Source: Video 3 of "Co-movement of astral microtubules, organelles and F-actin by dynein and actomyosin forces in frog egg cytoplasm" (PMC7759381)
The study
The authors use interphase Xenopus laevis egg extract, a cell-free cytoplasm, in passivated chambers about 20 µm deep. Antibody-coated beads act as artificial microtubule organizing centers (MTOCs) that grow microtubule asters. They study how asters, organelles and F-actin move.

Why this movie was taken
To compare four conditions followed in parallel. Rows, top to bottom: control with F-actin intact; dynein inhibited (p150-CC1); F-actin fragmented (Cytochalasin D); both treatments. Columns, left to right: F-actin (Lifeact-GFP, green), ER (DiI, red), organelles in DIC (gray), and the chromosomal passenger complex, CPC (labeled anti-INCENP, gray), which marks interaction zones between asters and also gives some signal on MTOCs. Microtubules are not shown. Lines drawn on the CPC column join neighboring MTOCs: red, pair scored as having a CPC-positive zone; blue, no zone. Probably widefield, 20x. Printed clock 6 to 35 min, counted from filling the chamber and warming to 20°C. Scale bar 300 µm.

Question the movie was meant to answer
How do MTOC positions and the F-actin, ER, organelle and CPC patterns change over time in each condition, and do the conditions differ?

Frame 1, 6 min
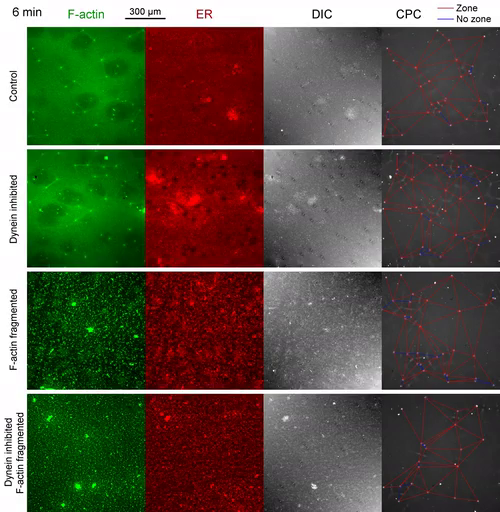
This cell-free interphase egg cytoplasm rebuilds the machinery that spaces asters before cleavage. Bead MTOCs nucleate microtubules that grow outward, plus ends leading. Dynein can pull on these microtubules and carry ER and other organelles toward the MTOCs, while F-actin forms a gel that can mechanically couple asters, organelles and cytosol. Where neighboring asters meet, antiparallel bundles recruit CPC, and its Aurora B activity locally clears microtubules and F-actin [PMC13640693]. Removing dynein, intact F-actin or both asks which of them moves the asters and their surroundings.

At 6 min the MTOCs are scattered and the asters are probably still young. With F-actin intact, Lifeact shows a continuous network with bright foci and broad, actin-poor patches, some lying over ER-rich clumps. Cytochalasin has already broken that network into puncta, and the ER is granular too, most coarsely where dynein is active; there it is already somewhat denser at MTOCs, so inward transport has probably begun. With dynein inhibited alone, small ER-poor holes mark the MTOCs, whereas control ER is fairly even. CPC marks MTOCs and only a few faint lines between close neighbors, so most zones have yet to form; many pairs joined as zone-positive show none, so the scoring probably reflects later frames.

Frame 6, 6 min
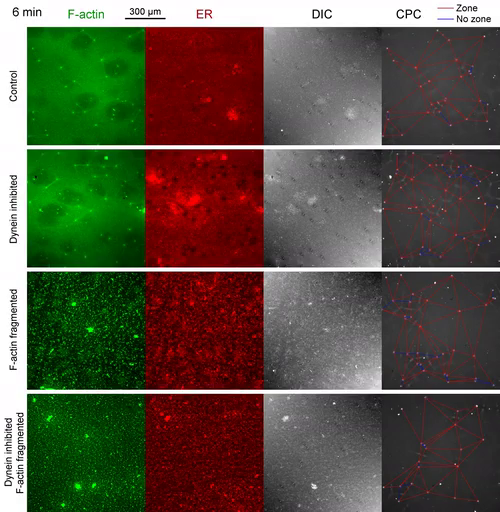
None of the four extracts visibly changed. The printed clock still reads 6 min, and the MTOCs, F-actin, ER, other organelles and CPC lines all hold the same positions, down to the individual actin puncta and ER clumps in the cytochalasin rows. This is most likely the opening time point held on screen rather than a pause in the biology, since living extract would normally show at least some drift of its organelles. The stillness therefore says nothing yet about whether dynein or F-actin moves the asters. It does fix the starting state: the differences in actin and ER texture between conditions are already present before any MTOC movement can be followed here.

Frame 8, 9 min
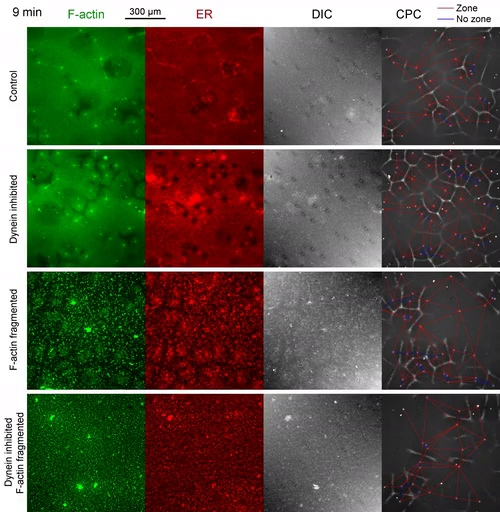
Growing asters have now met their nearest neighbors, and CPC has assembled where they meet, in all four extracts. Lines that were faint or absent at 6 min are now bright boundaries, most complete among the closely packed dynein-inhibited asters; many widely spaced pairs still lack one. Zone assembly therefore requires neither normal dynein activity nor intact F-actin. Asters are already moving as zones form: in the control, close neighbors (60–130 µm apart at 6 min) have spread from about 100 to 114 µm on average, against roughly 1–6 µm of widening elsewhere. MTOCs in the doubly treated extract shift about 10 µm together, as drift would.

With dynein inhibited alone, actin-poor seams now separate bright actin foci at MTOCs, matching CPC zones and consistent with local F-actin disassembly. Control clearing is patchier. The ER holes there have deepened and coincide with those actin foci, so aster centers are losing ER, possibly through outward, kinesin-like transport.

With F-actin fragmented and dynein active, ER and actin puncta instead gather into islands separated by depleted lanes, probably as dynein pulls organelles inward. The doubly treated extract keeps both nearly even, supporting that reading.

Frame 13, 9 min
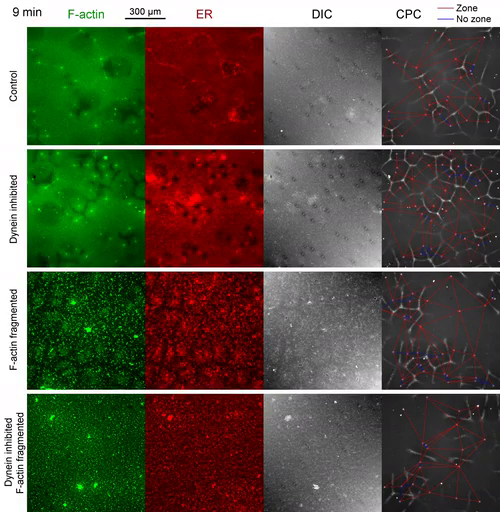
None of the four extracts changed. The clock stays at 9 min and every MTOC, CPC boundary, actin focus and ER hole keeps its place, so this is the same time point held on screen. It adds no evidence about aster movement, and it doesn't show that the zones have stabilized.

The held view does help with one earlier inference. With dynein inhibited alone, many ER holes coincide with small dark spots in DIC that probably mark MTOCs. Similar spots occur in the control, yet its ER shows few matching holes. The holes are therefore unlikely to be just ER displaced or hidden by the beads. More likely, dynein normally keeps membrane near aster centers, and losing it lets outward transport win. A kinesin is a plausible driver, but this movie does not test that.

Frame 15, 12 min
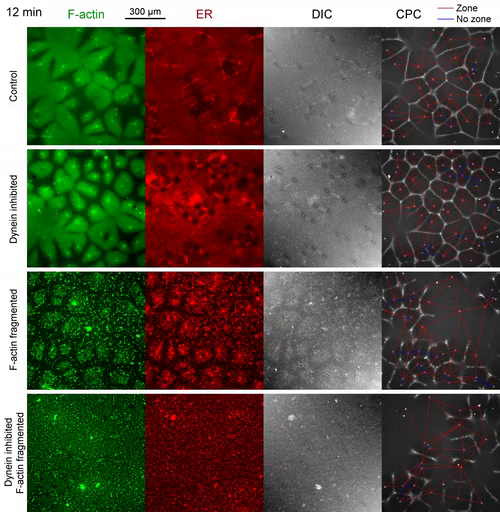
The intact F-actin gel has broken up along the aster boundaries, and this doesn't need dynein. In both the control and the dynein-inhibited extract, the CPC segments have lengthened and joined into near-closed polygons. Matching actin-poor lanes now separate islands of network around the MTOCs. Lanes taper to points where the CPC lines end in MTOC-poor regions, so clearing follows zone extension, as local actin disassembly by CPC predicts. Many lanes are wider than their CPC line; retraction of the cut gel probably adds to disassembly. Asters move apart meanwhile: close control neighbors now average about 128 µm, up 14 µm in three minutes, roughly twice the gain in the other extracts.

Control ER is starting to thin along the zones, more weakly than actin. In the dynein-inhibited extract ER still runs evenly across them, so zones don't simply exclude all cytoplasmic contents. Its centers keep their ER holes.

With F-actin fragmented and dynein active, actin puncta and ER have condensed into sharper shared islands with clearer lanes. The doubly treated extract gathers neither toward MTOCs; puncta and ER are, if anything, slightly denser along its new CPC segments, strengthening the case that dynein drives the gathering.

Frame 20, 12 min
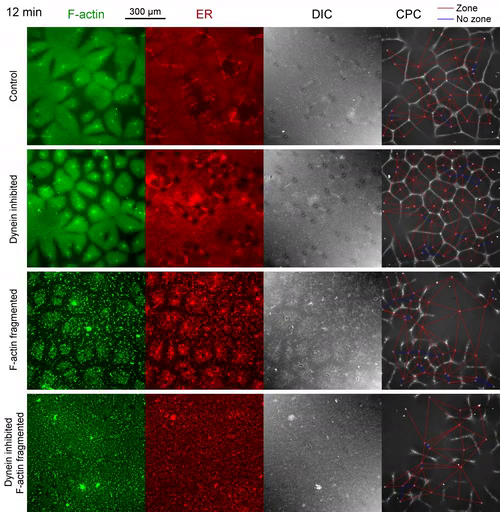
None of the four extracts changed. The clock stays at 12 min, and the actin islands, ER holes, organelles and CPC boundaries all hold their places, so this is the same time point held on screen. It doesn't show that clearing or zone growth has stopped.

The held view does sharpen one comparison. Dynein is active in both the control and the F-actin-fragmented extract, yet ER is far more concentrated at MTOCs in the fragmented one, about 2.2 times its local average against 1.4 times in the control. Intact F-actin therefore probably restrains dynein-driven gathering, perhaps because the gel holds membranes in place. The fragmented extract's islands are clearest where MTOCs are crowded and CPC segments have formed, and weak in the sparse, zone-free area, so they probably reflect individual asters collecting material rather than spontaneous clumping. Without a microtubule label, that link remains indirect.

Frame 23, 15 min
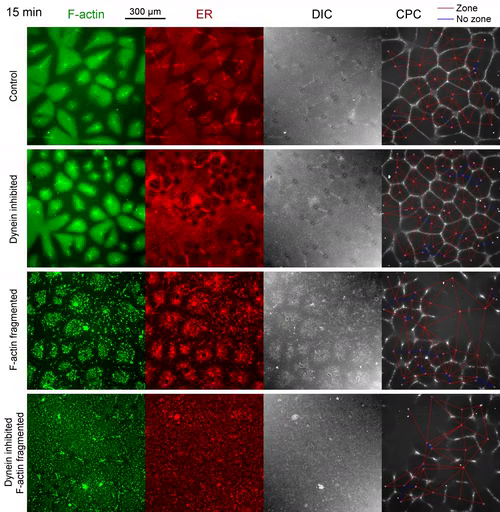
Dynein activity now separates the two extracts with intact F-actin. The control ER has divided further into islands around the asters, with thin depleted lanes along the CPC boundaries. In the dynein-inhibited extract, ER is only starting to thin at those boundaries; it gathers into a brighter mesh around the holes, a few tens of micrometers from the MTOCs, and into strands running between neighboring MTOCs. Dynein probably draws control ER to the centers, while ER without it may be pulled partway in by the actin gel.

Actin islands shrink and brighten in both extracts, so this needs little or no dynein. Actin-poor lanes are now much wider than the CPC lines and, in the control, wider than the ER lanes. This fits gel contraction, probably by myosin, added to disassembly; in a related cycling extract, actin clears at the midplane even with myosin-II inhibited [PMC13640693].

Close control neighbors have spread to about 142 µm, still separating faster than in the other extracts. With F-actin fragmented and dynein active, islands sharpen and stand out in DIC, so other organelles are gathering too. In the doubly treated extract sorting runs the other way: actin puncta, and ER more weakly, collect along the CPC boundaries and thin around MTOCs.

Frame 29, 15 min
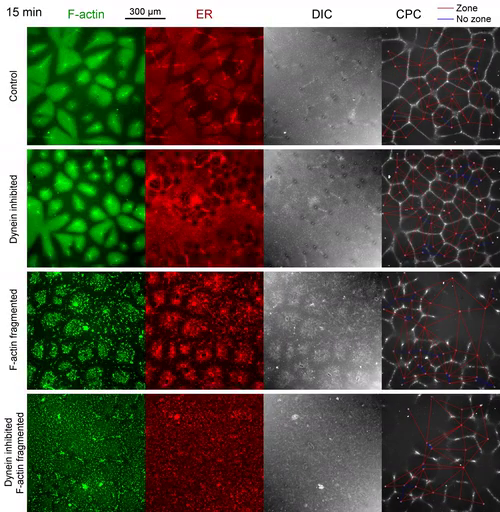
None of the four extracts changed. The clock stays at 15 min, and the actin islands, ER lanes and holes, DIC-visible organelles and CPC boundaries all keep their places, so this is the same time point held on screen. It doesn't show that gel contraction or dynein-driven gathering has paused.

The held view does qualify my reading of the ER holes. With F-actin fragmented and dynein active, several ER islands also have a small dark center, tightly ringed by bright ER. A dark center alone therefore doesn't indicate lost dynein; the bead and the material packed against it probably exclude some membrane. What distinguishes the dynein-inhibited extract is how consistently and widely the center is cleared: ER is lowest within about 15–20 µm of nearly every MTOC and peaks in a ring roughly 35–55 µm out, rather than at the MTOC. ER is already slightly lower at the boundaries than in that ring, so it hasn't simply moved to the aster edges. Losing dynein seems to prevent the last step of gathering, close to the center.

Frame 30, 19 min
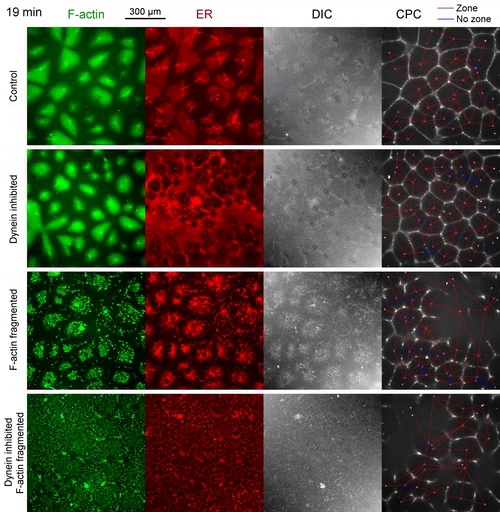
The actin gel is still pulling into separate, aster-centered islands with or without dynein. In both intact-actin extracts, several narrow bridges joining islands have parted, and actin-poor lanes have widened around CPC lines that remain narrow. Continued contraction, probably by myosin, plus loss at island edges could explain this; zone widening alone could not.

Control ER now forms more distinct islands with broader dark lanes, and DIC-visible organelles begin to cluster at MTOCs. The ER islands often extend beyond the actin inside them, so the gel still appears to slip past membrane. With dynein inhibited, new ER-poor areas open along the aster boundaries, while ER condenses in rings around the small central holes and in strands joining MTOCs. ER is thus moving toward the asters without normal dynein, most simply carried by the contracting gel.

With F-actin fragmented and dynein active, the islands sharpen, while the sparse, zone-poor region stays more diffuse. In the doubly treated extract, puncta and ER keep collecting at CPC boundaries, and MTOCs and organelle clumps drift together by about 10 µm, suggesting bulk flow. Separation of close control neighbors is slowing, to about 148 µm.

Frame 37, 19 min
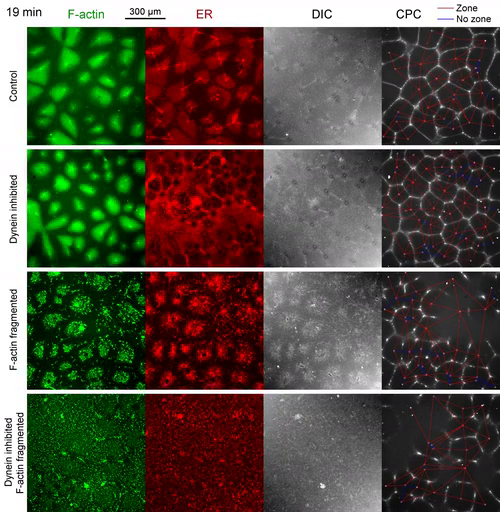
None of the four extracts changed. The clock stays at 19 min, and the MTOCs, actin islands, ER holes, DIC-visible organelles and CPC boundaries all keep their places, so this is the same time point held on screen. It doesn't show that contraction or transport has stopped.

The held view does qualify my statement that zones don't need intact F-actin. CPC assembles without it, but in both F-actin-fragmented extracts the boundaries remain short, bright segments with gaps, even where MTOCs are fairly crowded, whereas both intact-actin extracts have nearly closed polygons. Dynein doesn't explain the difference, because it is active in one extract of each pair. Intact F-actin may help zones extend or stay continuous, perhaps by steadying the aster boundary. Uneven MTOC spacing could also contribute, since the large zone-free areas have few MTOCs, so this link is tentative.

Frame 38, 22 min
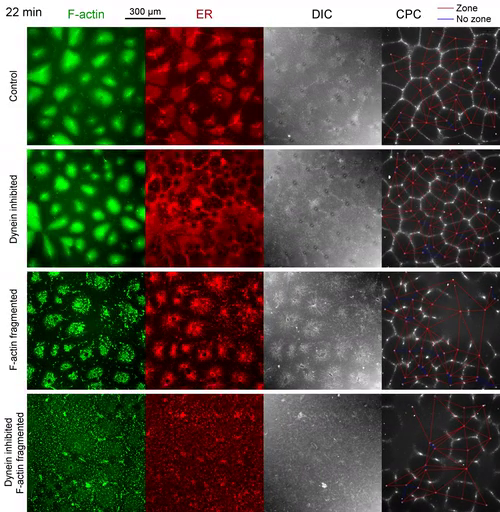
Membrane is now leaving the aster boundaries in both extracts with intact F-actin, with or without dynein. Control ER draws into smaller, sharper islands, and DIC-visible organelles cluster more clearly around MTOCs, as dynein-driven inward transport predicts. With dynein inhibited, dark, ER-poor areas spread along the boundaries into parts that were nearly continuous. ER and some DIC-visible material lie in rings around MTOCs and in strands joining one MTOC to the next, so the network links aster centers rather than outlining aster edges. The holes at the MTOCs persist but are shallower. This fits ER moving with the contracting gel but failing to pack against the center without dynein.

Actin islands shrink modestly in both. With dynein inhibited, a long wedge of actin nearly separates from its neighbor, joined only at a thin tip. Islands recede while CPC polygons largely stay in place, so contraction, probably by myosin, still fits better than zone spreading.

With F-actin fragmented and dynein active, organelle islands become more compact and begin to appear in the sparser region. In the doubly treated extract, ER and puncta stay enriched at CPC boundaries. Close control neighbors now gain only about 4 µm.

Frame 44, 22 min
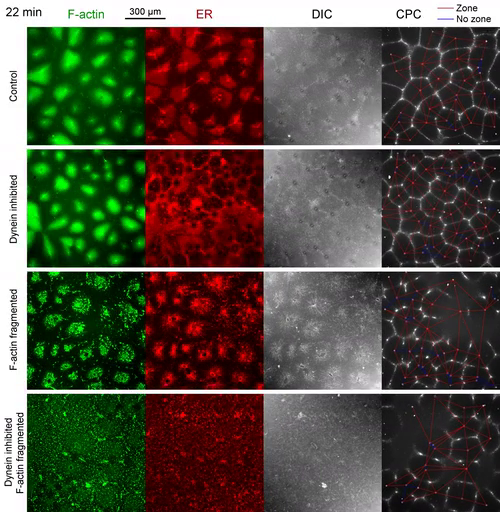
None of the four extracts changed. The clock stays at 22 min, and the MTOCs, actin islands, ER, DIC-visible organelles and CPC boundaries all keep their places, so this is the same time point held on screen and doesn't show that sorting has stopped.

The held view suggests that actin gathers around asters in two different ways. With F-actin fragmented and dynein active, actin puncta and ER share nearly the same islands; in the doubly treated extract both are instead denser at the CPC boundaries. The fragments therefore probably ride with motor-carried organelles, perhaps attached to membrane, in whichever direction those move. Intact F-actin forms islands even with dynein inhibited, which fits a gel contracting on its own, probably through myosin. ER there overlaps the actin islands except at their centers and is depleted between them. Because neither gathers around MTOCs when the gel is also fragmented, the contracting gel probably carries ER inward, with dynein adding the final concentration at the MTOC.

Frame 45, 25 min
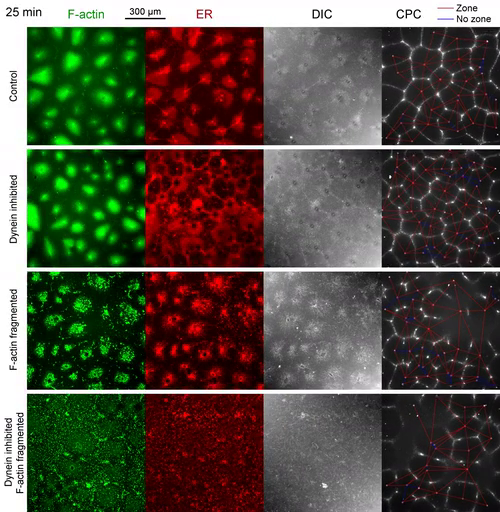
The last actin bridges are parting while membrane sorting continues more slowly. With dynein inhibited, the wedge of actin has lost its thin link to the large neighboring island, and its end has drawn back and become blunter. That is what a gel under tension should do, and since dynein is inhibited, myosin is the likelier source, though loss of actin at the tip could contribute. Other actin islands in both intact-actin extracts shrink only slightly, so most of the contraction may be over.

Control ER islands tighten a little more, and DIC-visible organelles cluster more clearly around MTOCs, consistent with continued dynein-driven transport. A fine strand of ER still joins two MTOCs; that pair, zone-positive, has spread from about 75 µm at 6 min to 163 µm, so the strand has probably been drawn out between them. With dynein inhibited, ER thins further along the boundaries and brightens in the rings around MTOCs.

With F-actin fragmented, islands condense modestly. In the doubly treated extract, ER and puncta remain enriched at CPC boundaries. MTOC spacing now changes by only about 0–3 µm on average among close neighbors in all four.

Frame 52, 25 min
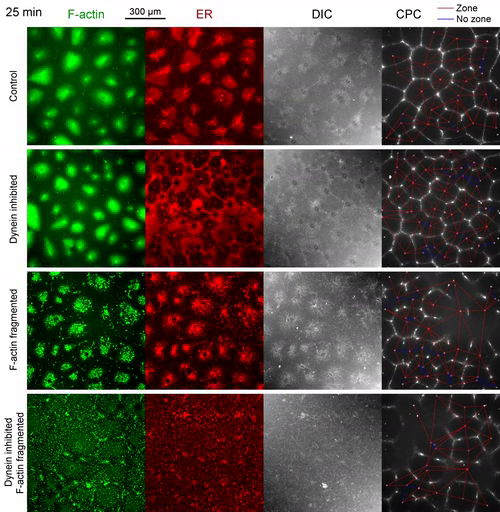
None of the four extracts changed. The clock stays at 25 min, and the MTOCs, actin islands, ER, DIC-visible organelles and CPC boundaries all keep their places, so this is the same time point held on screen and doesn't show that the rearrangement has finished.

The held view does separate what intact F-actin and dynein each contribute. With both removed, ER is about a third denser along CPC boundaries than its local average and somewhat sparse near MTOCs, though its clumps stay scattered. With dynein inhibited but F-actin intact, the boundaries are instead depleted and ER rings every aster. Intact F-actin therefore reverses the sorting, most simply because its contracting islands drag membrane inward. The outward pattern seen without it could come from a plus-end motor such as kinesin, or from exclusion by dense microtubules. The small holes at MTOCs in the dynein-inhibited extract were already present at 6 min, before the actin islands separated, so contraction alone is unlikely to explain them. The doubly treated extract also has fewer MTOCs and granular ER, so the comparison remains tentative.

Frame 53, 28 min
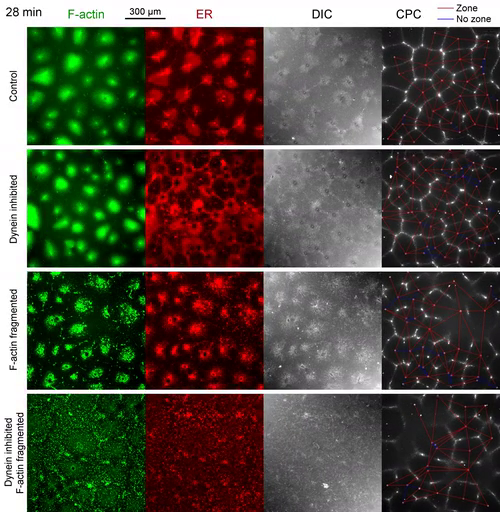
Rearrangement is slowing: the extracts are mostly refining patterns they already have. With dynein inhibited, the severed actin wedge keeps shortening and rounds into a stubbier island, as expected if a contractile gel relaxes its shape once its tether is gone; myosin is still the probable driver. Most other actin islands in both intact-actin extracts change little, so bulk contraction appears nearly spent.

Membrane sorting is still advancing. Control ER islands tighten slightly and DIC-visible organelles form more distinct clusters around MTOCs, though a fine ER strand still bridges two islands. With dynein inhibited, ER keeps condensing in rings around MTOCs and in strands between them, the boundaries darken, and the central holes become shallower.

Many control MTOCs shift about 10 µm along with their actin and organelles while close neighbors hold their spacing, so each aster and its contents move as a unit, by mechanical coupling or shared flow. The fragmented-actin islands are nearly steady, with close neighbors still creeping apart. In the doubly treated extract, rounded domains poor in puncta surround many MTOCs, and puncta and ER stay concentrated at CPC boundaries.

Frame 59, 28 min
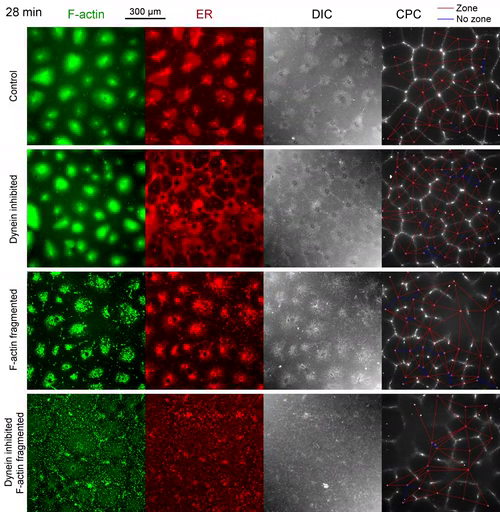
None of the four extracts changed. The clock stays at 28 min, and the MTOCs, actin islands, ER, DIC-visible organelles and CPC boundaries all keep their places, so this is the same time point held on screen and doesn't show that sorting has finished.

The held view does show that the dynein-inhibited extract has two kinds of ER-poor region. The largest lie along the CPC boundaries and where several boundaries meet, in the same places that have lost F-actin. The smaller holes, with little ER within about 10 µm of the MTOC, sit inside rings of ER on nearly every aster. Some rings are broad and bright while others, where ER was sparser from the start, are thin. The two regions probably have different causes: boundary loss goes with gel contraction or CPC activity, whereas the central hole goes with lost dynein. Local membrane supply could account for the uneven rings, but this movie can't separate it from residual dynein activity.

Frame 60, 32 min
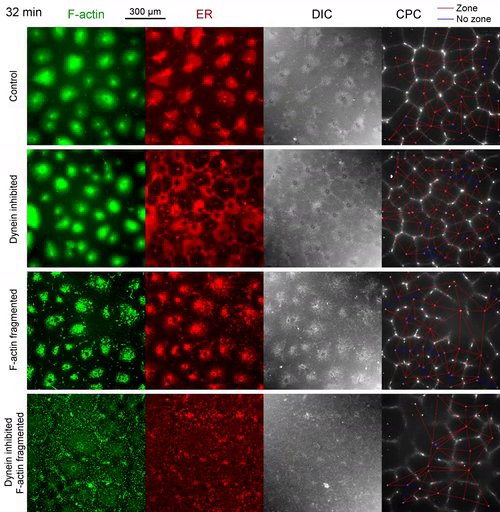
All four extracts are close to steady. In the doubly treated one, the outward sorting is plain but advances little: actin puncta stay thin around many MTOCs, leaving rounded domains of diffuse Lifeact signal that brighten toward the MTOC, and they lie in ragged strands along the CPC boundaries. ER is enriched along the same strands, about a third above its local average, though less strikingly than the puncta. This fits plus-end-directed transport, perhaps by kinesin, though exclusion by dense microtubules is also possible.

With dynein inhibited alone, ER-poor areas at the boundaries darken slightly and the rings and strands around and between MTOCs sharpen, while actin islands barely change.

Control MTOCs, organelle islands and CPC polygons mostly shift together and close neighbors hold their spacing, so bulk drift explains this better than asters pulling apart. Fine ER strands still bridge control islands, suggesting their membranes remain partly connected. With F-actin fragmented and dynein active, islands hold nearly steady.

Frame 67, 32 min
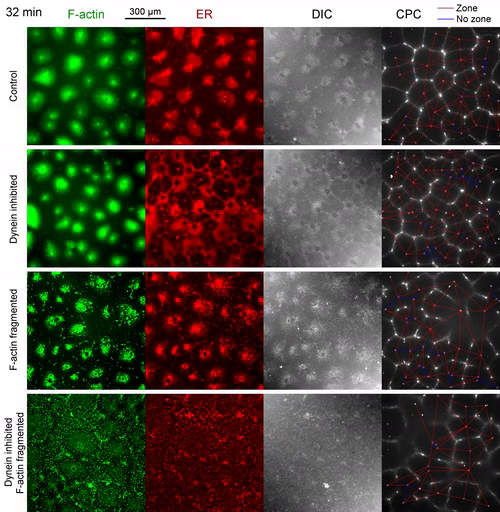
None of the four extracts changed. The clock stays at 32 min, and the MTOCs, actin, ER, DIC-visible organelles and CPC boundaries all keep their places, so this is the same time point held on screen. It doesn't show that the outward sorting in the doubly treated extract has stopped.

The held view does support my idea that actin fragments ride on membrane. With dynein active, the puncta share islands with ER. In the doubly treated extract, puncta and ER are both densest along the CPC boundaries, and many of the same clumps appear in both channels. Fragments and membrane may be attached, or both may be moved or excluded by the same microtubules. Their shared position depends on dynein, near MTOCs when it is active and at the boundaries when it is inhibited, whereas intact actin forms aster-centered islands either way and ER then stays with it except at the center.

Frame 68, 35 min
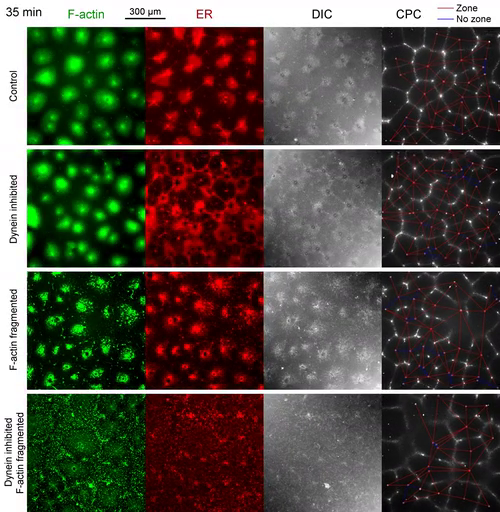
All four extracts have reached a near-steady arrangement, with very little change over these three minutes. In both intact-actin extracts, actin islands neither shrink nor separate further, so gel contraction is probably nearly balanced by resistance, or its driving force has fallen. Control ER stays gathered near MTOCs, and the thin strand between two islands persists, so some membrane continuity survives dynein-driven gathering. With dynein inhibited, the ER rings, the strands between MTOCs and the dark boundaries hold their shape.

In the doubly treated extract, domains poor in puncta remain around many MTOCs, with puncta and ER at the boundaries; this sorting doesn't clearly advance. CPC lines persist but are beaded and fainter in places. A steady pattern doesn't mean motors or filament turnover have stopped. Spacing between close neighbors changes by only about 2 µm or less on average, little more than the measurement can resolve. Compared with 6 min, neighbors that started 60–130 µm apart have gained about 60 µm in the control, 25 µm with dynein inhibited and 30 µm in each fragmented-actin extract.

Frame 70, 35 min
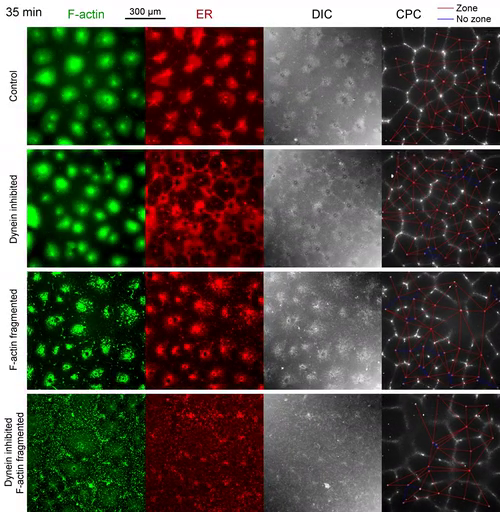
None of the four extracts changed. The clock stays at 35 min, and the MTOCs, actin, ER, DIC-visible organelles and CPC boundaries all keep their places, so this is the same time point held on screen. It adds no evidence that the near-steady state would last.

The held view does weaken my suggestion that intact F-actin helps zones stay continuous. By now the dynein-inhibited extract with intact F-actin also shows fainter stretches and gaps between bright CPC segments, while the doubly treated extract has long, curved boundaries. MTOC spacing may matter more: pairs scored as lacking a zone are mostly close neighbors, and they are common among the crowded asters of both single-inhibitor extracts. Such pairs probably grew as nearly one aster, with too little antiparallel overlap to recruit CPC, though the missing microtubule label leaves this untested.

